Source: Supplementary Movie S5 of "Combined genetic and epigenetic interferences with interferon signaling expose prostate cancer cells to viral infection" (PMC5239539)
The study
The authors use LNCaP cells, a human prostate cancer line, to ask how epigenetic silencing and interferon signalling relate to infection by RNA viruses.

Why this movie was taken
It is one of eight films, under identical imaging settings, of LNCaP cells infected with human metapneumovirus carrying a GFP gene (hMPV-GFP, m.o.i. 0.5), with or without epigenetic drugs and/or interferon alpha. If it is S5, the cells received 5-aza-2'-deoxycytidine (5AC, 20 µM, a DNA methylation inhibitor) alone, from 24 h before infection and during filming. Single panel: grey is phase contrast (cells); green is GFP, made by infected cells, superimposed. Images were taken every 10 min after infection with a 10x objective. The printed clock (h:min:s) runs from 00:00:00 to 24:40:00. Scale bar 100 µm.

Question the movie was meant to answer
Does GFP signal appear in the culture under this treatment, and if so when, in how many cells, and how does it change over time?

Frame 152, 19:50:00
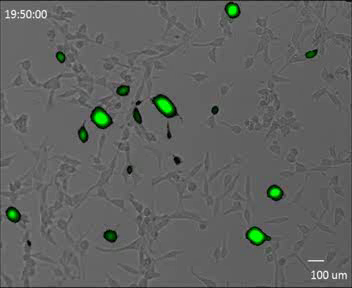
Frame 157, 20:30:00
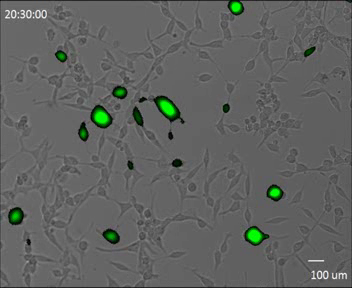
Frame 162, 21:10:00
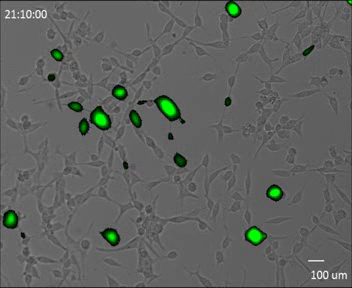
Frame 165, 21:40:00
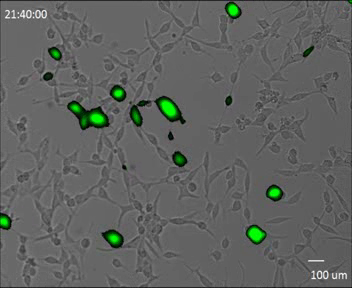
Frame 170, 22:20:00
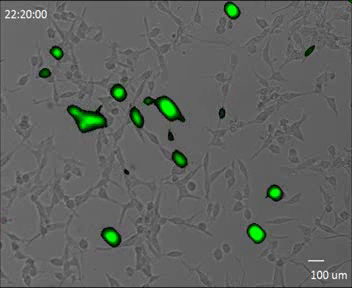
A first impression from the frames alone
A GFP-dark cell becomes clearly GFP-positive within one 10-min interval, without the usual dark threshold stage. Seen: at 20:30 only the leader and its lower neighbour are positive here. At 21:00 a dark spindle touches the leader (note 11). At 21:10 a compact, clearly positive body lies in its place, and by 21:40 it is bright and joined to the leader. The tracked recruits (first leader, upper-right cell, far-left cell, cell beyond the process tip) instead spent roughly 30-60 min as a dark threshold silhouette. The leader lost about 14% of its displayed GFP as the neighbour gained. Inference: ready-made GFP moved through a fusion-protein pore or intercellular bridge. If so, GFP here does not report new viral transcription, and GFP-positive counts may include recipients that were never infected by virions. A producer sliding out from over or under the leader remains possible.

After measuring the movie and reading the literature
Infected cell abruptly fills neighbour with green protein
In one film of virus-infected prostate cancer cells, one cell with no visible green signal turned clearly green within ten minutes while the bright cell it touched dimmed by a similar amount, as if ready-made protein had flowed across.

This rests on one event in one movie. Of four other movies, none shows a clear repeat, and the one candidate, in untreated cells, showed rising total signal and no visible donor loss. Tests of membrane continuity, dye exchange or recipient infection cannot be made from these films.

Cells infected with this GFP-carrying virus normally announce themselves slowly: a newly positive cell first appears as a black silhouette just over the display threshold. Of nine new objects detected in this movie, eight began with a green peak of 18 or less; one began at 127. That one was a narrow spindle lying against the first bright cell. It had no detectable GFP up to 21:00, held a compact green body at 21:10, and reached 191 at 21:20.

The bright cell paid for it. Its displayed GFP fell from 42.8 to 37.2 to 35.1 thousand units as the neighbour rose to 5.3 and 9.9 thousand; a second bright cell did not change. Among 254 steps of bright cells here this was the largest fall, though two others passed 10%, one segmentation-dependent and one in a damaged frame. The donor core is clipped, so the balance is approximate.

A hidden bright cell sliding out is a real concern: three of four sudden onsets flagged in the untreated movie were moving or misjoined cells. Here the spindle's two ends stay at the same pixels while its middle fills, and no spare spindle remains. A harder rival is that the spindle was an extension of the bright cell, since it lengthened outward beforehand. One thin protrusion elsewhere does show in the overlay, which weakens that idea without excluding it. By 21:40 three bodies are joined, and later partly separate.

Seen, then: coincident loss and gain, in place. Inferred: opened cytoplasmic continuity, at about 0.65. Untested: fusion versus bridge, the viral fusion protein as cause, and whether the recipient was silently infected.

The paper treats GFP as reporting infection in single live cells and does not mention transfer in the passages read. Its 22-hour 5AC panel is this field, cluster included. Dye passage from hMPV-infected cells to uninfected neighbours is already published, as are F-dependent syncytia. What is left is a well-timed single example in LNCaP. It shows that a GFP-positive body may not have made its own GFP; it says nothing about how often, and does not touch the paper's several-fold drug effects.

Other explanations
1. The spindle was the leader's own protrusion and contents (perhaps one nucleus of a syncytium) moved along it, about 0.20. For: the spindle lengthened outward about 19:50-20:20; conserves the sum. Against: shape like neighbouring dark spindles; one thin protrusion of a bright cell in this movie does show in the overlay (28-48 px, peak 7-19, frames 128-134). That is one clear control, and an automated search for others mostly caught cell edges, so this rival is weakened, not excluded.
2. A bright cell slid out from over or under the leader, about 0.10. For: conserves the sum; in S1, 3 of the 4 detected 'sudden' onsets with peak above 100 were simply moving or misjoined bright cells, one shifting about 30 px in 20 min. Against: the spindle was visible at the spot from about 20:00, its ends stay, no spare spindle remains.
3. New viral GFP synthesis, about 0.03. Against: 0 to 127 in 10 min versus 18 or less in the other 8 first appearances here, with donor loss at once. For: steps from 0 to up to 73 occur in S1, where cells are brighter.
4. Display, focus, duplicate-frame or codec artefact, about 0.02. Against: other cells steady, persists in later images, clock checked.

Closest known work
Nearest, opened: PMC10653870. hMPV-infected GFP-positive BEAS-2B cells pass an injected cytosolic dye to 11 of 44 touching neighbours, 9 of them GFP-negative (1 of 14 in mock, P=0.0586); inclusion bodies move through extensions. Same: cytoplasmic continuity between an infected cell and a negative neighbour. Left as new: one spontaneous event in LNCaP with reporter loss in the donor and gain in the recipient timed to 10 min at about 21 h.
PMC5040343 (opened): hMPV intercellular extensions and antibody-independent direct spread; no quantified reporter transfer in the passages read.
PMC4372586 (opened): F-dependent syncytia with GFP-hMPV (15.9 versus 1.2 nuclei per GFP-positive cell, day 3) in LLC-MK2, stills by day.
PMC6879720 (abstract only): measles ribonucleoproteins spread rapidly between airway cells; different virus and cargo.
No LNCaP match in the searches made.

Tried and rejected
Whole-frame difference for removing duplicates failed in low-contrast S1 (78 unique frames) and gave false onsets; replaced by a clock-digit test. S1 'onsets' at frames 180 and 185 were an already bright motile cell and at frame 95 a moving positive cell. The S1 frame-160 candidate, first taken as a probable repeat, was downgraded after measuring no donor loss. An automated protrusion search mostly returned cell edges. Cluster totals after 21:40 rise (58k to 81k) and cannot test conservation. Micrometre speeds were not used, since scale bars differ between movies while cells look alike in pixels.

